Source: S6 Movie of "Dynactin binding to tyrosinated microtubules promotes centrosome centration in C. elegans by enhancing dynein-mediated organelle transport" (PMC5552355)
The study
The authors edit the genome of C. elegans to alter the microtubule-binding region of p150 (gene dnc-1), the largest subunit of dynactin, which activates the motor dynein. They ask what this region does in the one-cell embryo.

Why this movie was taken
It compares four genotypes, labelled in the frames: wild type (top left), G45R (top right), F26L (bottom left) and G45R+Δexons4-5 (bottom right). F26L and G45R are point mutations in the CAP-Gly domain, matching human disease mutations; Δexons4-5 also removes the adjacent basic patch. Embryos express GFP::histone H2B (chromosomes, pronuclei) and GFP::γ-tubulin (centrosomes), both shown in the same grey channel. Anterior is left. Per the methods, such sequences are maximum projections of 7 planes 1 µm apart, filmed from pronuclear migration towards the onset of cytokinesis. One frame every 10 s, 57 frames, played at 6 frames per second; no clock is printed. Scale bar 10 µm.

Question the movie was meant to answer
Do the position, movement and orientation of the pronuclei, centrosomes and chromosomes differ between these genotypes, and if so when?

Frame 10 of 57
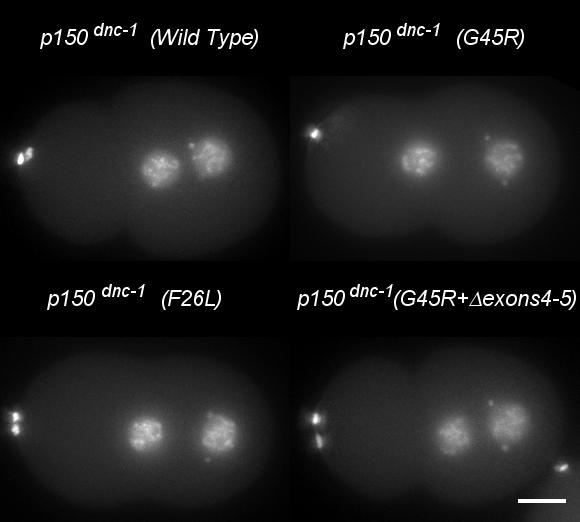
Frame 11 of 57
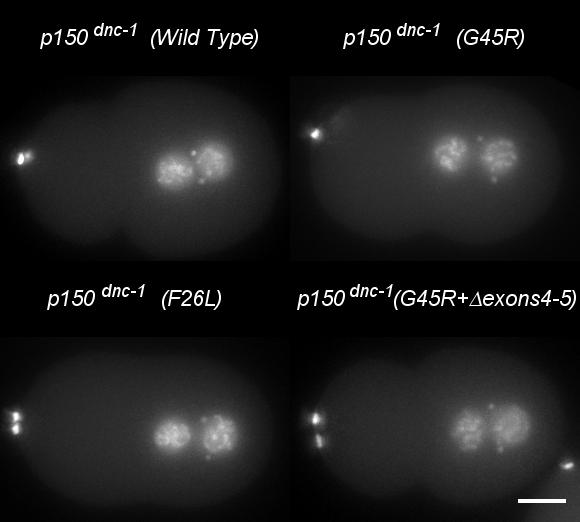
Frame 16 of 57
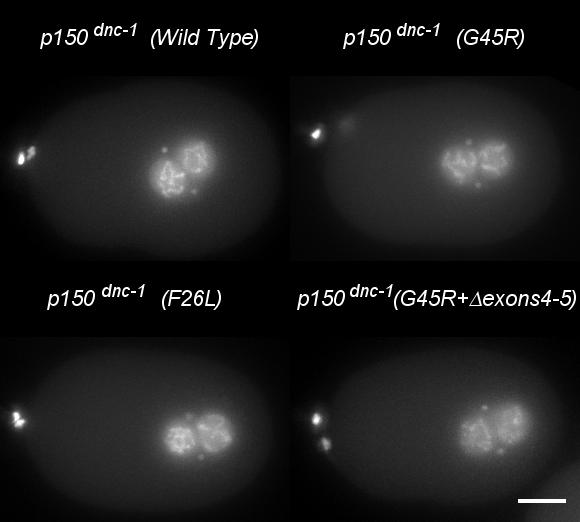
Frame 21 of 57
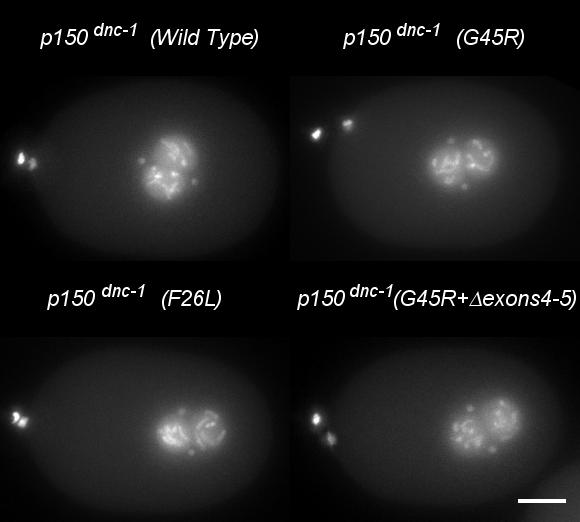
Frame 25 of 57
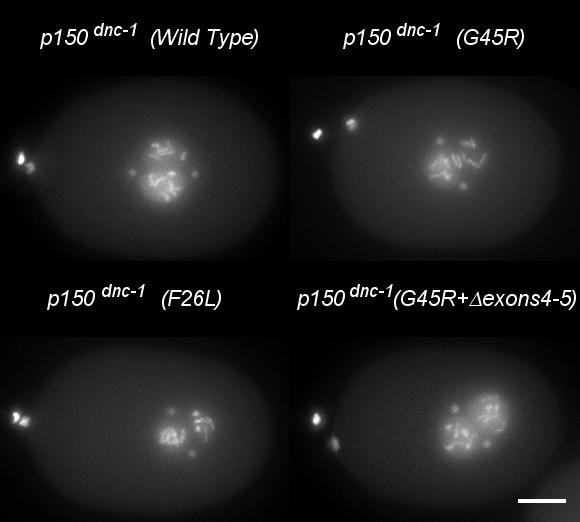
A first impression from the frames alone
Centring proceeds while rotation stalls in G45R, whereas F26L stays off-centre as well as crosswise. Seen: the G45R centrosome midpoint moves several µm anteriorly to near the cell centre while its axis stays close to crosswise; F26L remains posterior and crosswise. Established: both centring and rotation depend on dynein. Inference: net pulling and torque may need different amounts or sites of dynein-dynactin activity, so two mutations in one domain could affect them differently. With one embryo each, chance variation is an alternative.

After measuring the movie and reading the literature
Mutant nuclei reach the centre without turning
In one G45R worm embryo the joined nuclei moved to the cell centre about as fast as in one normal embryo but barely turned, while one F26L embryo stayed off-centre and barely turned; the paper's averages over 19 and 20 embryos show the two mutants alike, so the contrast between them is probably chance.

After the two pronuclei meet in a worm zygote, the joined nuclei and centrosomes must move to the cell centre and turn a quarter circle. The first reader saw these movements separate: centring without turning in G45R, neither in F26L. One embryo per genotype is shown, and the test that would decide it, position against angle in many single embryos per allele, cannot be run from the published material.

The description is right for these embryos. Between frames 16 and 25 the G45R midpoint moved 4.6 µm forward, from 62 to 53% of length, like wild type (4.8 µm), while its axis turned 15 degrees against 68. F26L moved 2.8 µm, ended at 64% and turned 9 degrees. Aligning the embryos by loss of nuclear haze leaves the contrast in place. F26L started further back, which explains part of it. The double mutant also moved at wild-type speed, from further back.

The inference that the two alleles affect centring and torque differently is not supported. Fig 3C plots the midpoint for 19 G45R and 20 F26L embryos: read by eye, both lie near 61% at envelope breakdown, behind wild type at about 52-53%, on nearly the same course. Fig 3D gives both a mean angle of about 56 degrees, with G45R embryos from about 14 to 89. Embryo-to-embryo variation is the likeliest account of the contrast.

Some measurements go against this. In 2 of 2 movies showing both alleles, G45R is the more central: by 11% here and by about 3% in S7. The G45R still in Fig 3A, apparently another embryo, is also near-centred and crosswise. But in S7, F26L has turned further than G45R, so the full contrast holds in 1 of 2 movies, and these few embryos were chosen for display.

That centring and turning can separate is already in the paper: loss of exons 4-5 impairs rotation without significantly perturbing centration, and GPR-1/2 depletion leaves centration near normal while rotation suffers; adding G45R worsens rotation, and the authors propose parallel pathways. The related nematode C. inopinata over-centres with little rotation. Across the 8 embryos of S6 and S8, position and angle rise together (Spearman 0.84), but this mixes genotypes and says nothing about any one allele.

What remains is small: one G45R embryo that centred like wild type while still crosswise. Why it did so is untested; endosome transport was measured in the double mutant, not in G45R or F26L alone. The movie's G45R embryo understates that allele's average centring defect.

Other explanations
1. Allele-specific split (G45R spares centring force but not torque; F26L loses both). For: 1 embryo each here, S7 position direction, Fig 3A still. Against: n=19 and n=20 averages coincide; rotation order reverses in S7. About 6%.
2. Centring and rotation partly independent in general. Reported in the paper for delta-exon4-5 and gpr-1/2(RNAi), so it complements rather than rivals the best explanation. Against, at embryo level: across the 8 embryos of S6 and S8 position and angle at about envelope breakdown correlate (Spearman 0.84; 0.86 without the S6 G45R embryo). That mixes 7 genotypes plus a second control and uses hand-chosen frames, so it suggests only that the S6 G45R embryo is the exception.
3. Start position or timing. F26L starts 4-7% further back than G45R and its envelope breaks down at most about a frame earlier. Its lower speed (2.02 against 2.89 µm/min) shows start position is not all. About 7% as main cause.
4. Outline or projection artefact: the shift in micrometres needs no outline. About 2%.

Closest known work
PMC5552355 (source, opened): same assay; means show no G45R-F26L difference; centring and rotation already separated by delta-exon4-5 and gpr-1/2(RNAi). Left as new: only the single-embryo trace.
PMC13712525 (opened at the rotation and centration passages): C. inopinata complex over-centres (spindle at 42% against 52%) with limited rotation (54 against 9 deg); same separation, different cause (species difference, weaker cortical pulling suggested).
PMC5838244 (opened at the same kind of passages): centration dynamics after removing cortical or nuclear dynein; I found no test of rotation in CAP-Gly mutants there.
PMC3698173: not opened, title in search only.

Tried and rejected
Threshold mask and free ellipse failed and were replaced. Aligning by haze-based envelope breakdown, start position and repeated frames tested: none removes the difference. Repetition sought in S7 and S8. Pooled 8-embryo correlation run: confounded by genotype. Figure values are by-eye readings; figures could not be digitised (only movie folders in the sandbox). My earlier wording that the double mutant is merely intermediate was narrowed: it translates at wild-type speed.

